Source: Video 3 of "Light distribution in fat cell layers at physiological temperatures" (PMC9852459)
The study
The authors combine computer models of light passing through layers of fat cells with optical coherence tomography of human and pig fat slices and microscopy of abdominal fat in living, anaesthetised rats, to study how packed fat cells shape light.

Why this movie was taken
It is one of the videos of rat abdominal fat, exposed by laparotomy. The tissue is unlabelled; grey levels show only the light reaching a monochrome camera through a 10x objective. The paper says blood vessels can lie behind the fat cells. Back-reflectance videos were recorded at 25 frames per second under white light, a 517 nm green LED or a 632.8 nm He-Ne laser. Some show untreated tissue; others show hot saline (50 °C), pressing with a 200 µm fibre tip, or the clearing agent PEG-300. The caption does not say which light or treatment applies here, so this is unsure. Single panel; no clock or scale bar.

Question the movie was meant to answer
How is light distributed over the fat cells and the tissue around them, and does anything change during the recording?

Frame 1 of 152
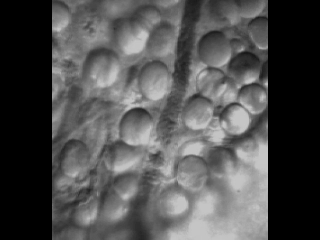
This is living white fat from the rat abdomen: adipocytes lying in a thin connective-tissue sheet and fed by small blood vessels. Each white adipocyte normally holds one large triglyceride droplet that pushes the cytoplasm and nucleus into a thin rim, while nearby vessels bring in lipid and carry away fatty acids released by lipolysis. Because the droplet has a higher refractive index than the watery matrix around it, each cell should also act as a tiny ball lens, and the recording asks where these lenses send light and whether that changes.

At the start the adipocytes look intact and full, smoothly round or oval, some overlapping and others separated by faintly fibrous matrix. Most are dark along one edge and bright toward the opposite one, and the shared direction suggests that they are refracting obliquely arriving light. A few have a bright centre instead, probably because they lie at a different depth or over brighter tissue. The dark, grainy band running between the cells is most likely a blood-filled vessel, darkened by haemoglobin absorption and scattering from red cells. It ends in a pale gap and resumes beyond it as a dark clump and a broader, blurred stretch; either other tissue hides it there, or that piece of lumen holds almost no red cells, which its sharp grain right up to the gap would favour. One thin grey arch over the bright area above the lower-right adipocyte could be a capillary or a deeper cell's rim. One frame cannot show whether blood is flowing.

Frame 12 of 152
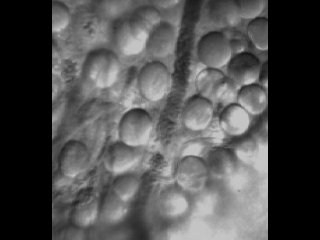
Red cells are flowing through several small vessels, but the main vessel's long stretch appears to stand still. Over these 11 frames (about 0.4 s, as the file repeats one frame in six of a 25 per second recording), the grain of that long stretch keeps its pattern right up to the pale gap. A column of stationary, packed red cells would look like this, although fixed texture lying over the vessel could hide flow beneath it.

The dark clump beyond the gap does move: it turns in place, clockwise as viewed, by about 250° per second. Its changing outline is therefore probably blood circulating in a short closed end of the vessel rather than red cells passing straight through.

Flow direction can be read in finer channels. Near the left edge, grains stream from the sharp patch into the blurred dark stretch below it at about three adipocyte diameters per second. At a similar speed, red cells leave the bright gap beneath the central oval adipocyte, pass the flank of the large round cell below it and reach the shoulder of the next one, where dark trains come and go.

The adipocytes drift together by a small fraction of a cell width but keep their outlines and light-to-dark gradients, with no sign of a treatment effect.

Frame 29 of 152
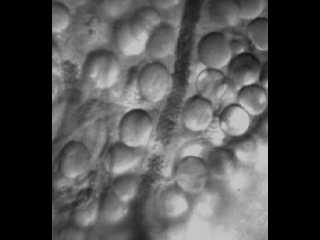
Red cells keep flowing quickly along the capillary beside the lower-left adipocyte, while the adipocytes hold their shape. Over these 17 frames (about 0.6 s), dark trains run from the bright gap beneath the central oval cell down to the adipocyte's shoulder at roughly four cell diameters per second. The channel there shows as a dark arch when a train fills it and as short pieces when plasma follows, as expected in a capillary only about as wide as a red cell.

Near the left edge, grains still stream from the sharp patch into the blurred stretch below at about three cell diameters per second. The rounded darkness that shows there is therefore blood passing through a fixed place, probably where the vessel leaves the plane of focus, and not one group of cells that has settled.

The main vessel's long stretch keeps the same grain and its gap stays pale, so its red cells still seem to stand. Beyond the gap, the dark clump keeps turning clockwise, about one turn in 1.3 s. Moving blood, rather than altered lipid lenses, explains most of the local changes in light.

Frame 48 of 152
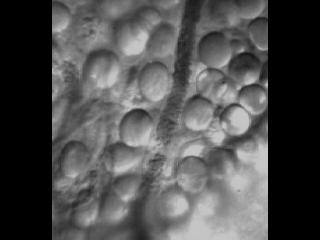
The capillary beside the lower-left adipocyte carries a clear train of red cells and then begins to slow. Over these 19 frames (about 0.6 s), a dark train enters as a steep streak above the adipocyte's shoulder, slides down to form the arch below it, and moves on, leaving faint grains. The streak and the arch are thus one train at successive places along a single channel, so no fork is needed to explain them. A pale stretch, probably plasma, follows along the large round cell's flank, and after it the next red cells advance more slowly.

The vessel near the left edge does not slow: its grains still run from the sharp patch to the blurred stretch at about three cell diameters per second. The loss of speed is therefore probably local to one capillary path rather than a fall in pressure across the tissue.

The main vessel's long stretch still shows the same grain up to its pale gap, and the clump beyond keeps turning clockwise at about 290° per second. The adipocytes keep their shape and shading, with no sign of lipid or heat-related change.

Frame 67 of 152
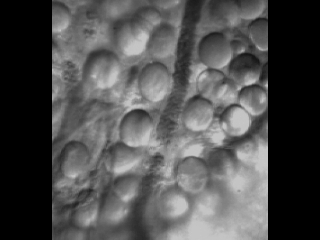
Flow in the capillary beside the lower-left adipocyte falls sharply. Over these 19 frames (about 0.6 s), its red cells slow from roughly three adipocyte diameters per second to less than one, all along the path from the bright gap beneath the central oval cell to the shoulder. Dark trains that earlier swept past in a few frames now creep along the large round cell's flank and linger at the shoulder.

The vessel near the left edge keeps its speed, about three diameters per second, so the slowing is again local. A cell lodging downstream, a rise in tone at the feeding vessel, or blood taking an easier branch could each cause it; the movie does not show which. In brain, brief stops in single capillaries are well known (PMC13334891), and in resting rat muscle about 87% of capillaries carry flowing red cells (PMC8087980), so uneven flow between neighbours is not unusual.

The main vessel's long stretch stays still. Beyond its pale gap the clump rounds up and then looks uneven, because unequally packed red cells are turning with it, clockwise, about once in 1.3 s. The adipocytes keep their outlines and shading.

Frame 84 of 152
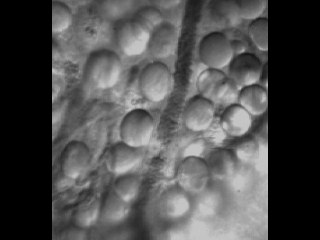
The capillary beside the lower-left adipocyte has nearly stopped. Over these 17 frames (about 0.6 s), its red cells creep on at about half an adipocyte diameter per second, some six to eight times slower than at first. The grains at the shoulder are probably the same cells held nearly in place, and the clear arch made by a fast train does not return. At the upstream end, in the bright gap beneath the central oval cell, a small round body with a bright centre also stays put; it may be a blood cell held in the slow channel.

The vessel near the left edge still runs at about three diameters per second, so other capillaries keep their supply.

The main vessel's clump beyond the pale gap makes more than a third of a turn, clockwise. A corner of dark blood swings from the upper right round to the lower right and a new projection comes up over the top, so its shapes are views of circulating blood rather than a clump dispersing downstream. The long stretch before the gap keeps its grain.

The adipocytes' outlines and shading persist, with no sign of clearing or heat damage.

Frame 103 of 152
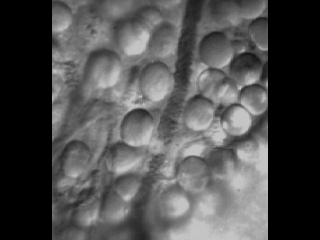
Blood keeps circulating in the main vessel's pocket beyond the pale gap, while the slowed capillary stays slow. Over these 19 frames (about 0.6 s), the dark clump turns clockwise by a little under half a turn. It looks compact, then long and joined to the blurred stretch below, then narrower, because denser and paler blood take turns along each side. No refilling through the gap is seen: the gap stays pale and the grain before it does not move. Blood trapped in the end of a vessel can be spun by a stream entering beside it. A fine channel does seem to meet this vessel just below the pocket, coming from the flank of the lower-right adipocyte, so it may drive the circulation.

That channel appears to continue up as the grey arch over the bright area, whose brightness flickers from frame to frame. A capillary carrying fast red cells fits this better than a deeper adipocyte's rim, which should stay steady.

Beside the lower-left adipocyte, red cells still creep at about a third of a cell diameter per second, and the grey patch beneath the central oval cell remains. The adipocytes show no clearing or heat damage.

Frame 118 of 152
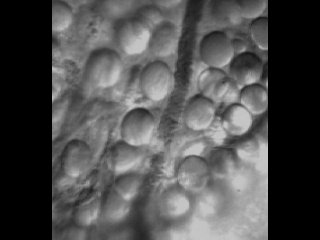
Neighbouring vessels now differ strongly in flow, and the adipocytes stay optically steady. Over these 15 frames (about 0.5 s), grains near the left edge stream steadily from the sharp patch into the blurred stretch below at about three adipocyte diameters per second. Its ragged and rounder looks are only different red cells passing through a fixed window of focus.

The capillary beside the lower-left adipocyte, by contrast, still carries red cells at only about a tenth of its early speed. The grey patch at its upstream end, beneath the central oval cell, stays.

Beyond the main vessel's pale gap, the clump goes on turning clockwise at about 280° per second, showing slanting bands as denser blood swings round. The long stretch before the gap keeps its grain, and its toothed edge holds the same shape, so the teeth there do not report moving blood.

The lipid lenses show no clearing or heat damage.

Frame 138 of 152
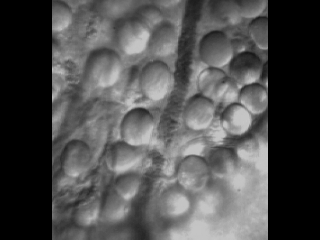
Blood turns in the main vessel's pocket without getting past the pale gap, while the adipocytes hold their optical state. Over these 20 frames (about 0.7 s), the clump makes almost half a clockwise turn, passing from a compact shape through a slanting bar and separate grains to a compact shape again. Because the same closed circulation continues and the grain before the gap stays fixed, the long stretch of this vessel seems to be without flow. A plug of platelets or white cells, a pinched lumen, or simple lack of pressure along this piece could each hold it; no clot is directly visible.

The capillary beside the lower-left adipocyte remains nearly stopped, at about a fifth of a cell diameter per second. The vessel near the left edge still runs at about three diameters per second, so supply to the wider tissue has not failed.

The grey arch above the lower-right adipocyte keeps flickering, which again favours a fast capillary over a cell rim. The adipocytes drift together slightly, yet their outlines and gradients persist, with no sign of swelling, clearing or heat damage.

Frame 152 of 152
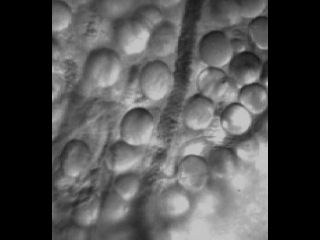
Flow stays unequal to the end, while the adipocytes remain intact. Over these last 14 frames (about 0.5 s), the clump beyond the main vessel's gap turns a little more slowly, at about 210° per second. Its dark blood also reaches slightly farther into the gap, part of which darkens for the first time. Red cells may be edging into a lumen that held mostly plasma, but the grain of the long stretch beyond it still does not move, so flow has not resumed.

The capillary beside the lower-left adipocyte has not recovered either; its grains keep their places and only creep. Near the left edge, red cells still stream at nearly three cell diameters per second.

The grey arch can be followed down the lower-right adipocyte's flank, where a dark streak comes and goes. It is probably a capillary curving around the fat cell; such close contact is usual in white fat and shortens the path for exchanging fatty acids.

Across the recording, the lipid-filled cells keep their bright and dark sides, while local light varies mainly along blood paths. There is no visible clearing, heat damage or lasting compression, although treatment beforehand cannot be excluded.

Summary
White adipocytes store fat in large lipid droplets that bend light, while small vessels between them carry blood that absorbs it. Over about 5 s (152 frames, one in six a repeat of a 25 per second recording), the fat cells stayed intact, but flow differed greatly between vessels. Near the left edge, red cells streamed in one steady direction at about three adipocyte diameters per second throughout. In the capillary from the bright gap beneath the central oval adipocyte to the shoulder of the lower-left one, red cells ran at three to four diameters per second until about 1.3 s, slowed sharply by about 2.2 s, and then only crept, more than ten times slower, to the end. The main vessel's long stretch kept the same grain and probably held standing blood. Beyond its pale gap, a dark clump of blood turned clockwise in place, about once in 1.3 s, slowing slightly at the end as blood edged into the gap. A grey arch above the lower-right adipocyte, present from the start, flickered and is probably a fast capillary. The tissue drifted by only a few per cent of a cell width, without a clear breathing or pulse rhythm.

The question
The movie answers this partly. Most adipocytes are dark along one edge and bright toward the opposite one, a few have bright centres, and the likely vessels are dark (frames 1 and 152). This fits refraction by lipid together with absorption by blood, but cell depth and uneven light from beneath also contribute. Change is clearer: adipocyte outlines and shading persist from frame 1 to 152, while local light varies along blood paths, steadily at the left edge, as rotation beyond the main vessel's gap, and less and less in the slowing capillary (frames 29, 48, 67 and 84). I saw no clearing, heat damage or compression during the recording. The movie cannot give light dose, depth or focusing strength, identify the lamp, or exclude earlier treatment.

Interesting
1. One capillary nearly stops within about a second while another keeps its speed. I am fairly sure of the slowing, but not of its cause: a lodged white cell, a change in tone upstream, or blood taking another branch. Labelled white cells and platelets with a plasma dye, followed for minutes over the whole branch, would separate these and show whether it restarts.

2. Blood spins in a pocket beside a pale gap, and the blood on the gap's other side seems to stand. This suggests a blocked or unpressurised piece of vessel with a side stream driving the circulation. I am confident of the rotation and moderately confident of the standing blood, since fixed overlying texture could hide flow. An endothelial label, platelet label and plasma dye in a depth stack would test for a plug or a pinched lumen; surgery and exposure could be a cause.

3. Small round bodies sit beside larger adipocytes in the right-hand cluster. They could be young or lipid-depleted adipocytes, which might mean local turnover. Confidence is low, because partly hidden or out-of-focus cells can look small. Lipid, membrane and nuclear dyes with three-dimensional imaging would show their true size; lineage tracing would be needed to show new cell formation.

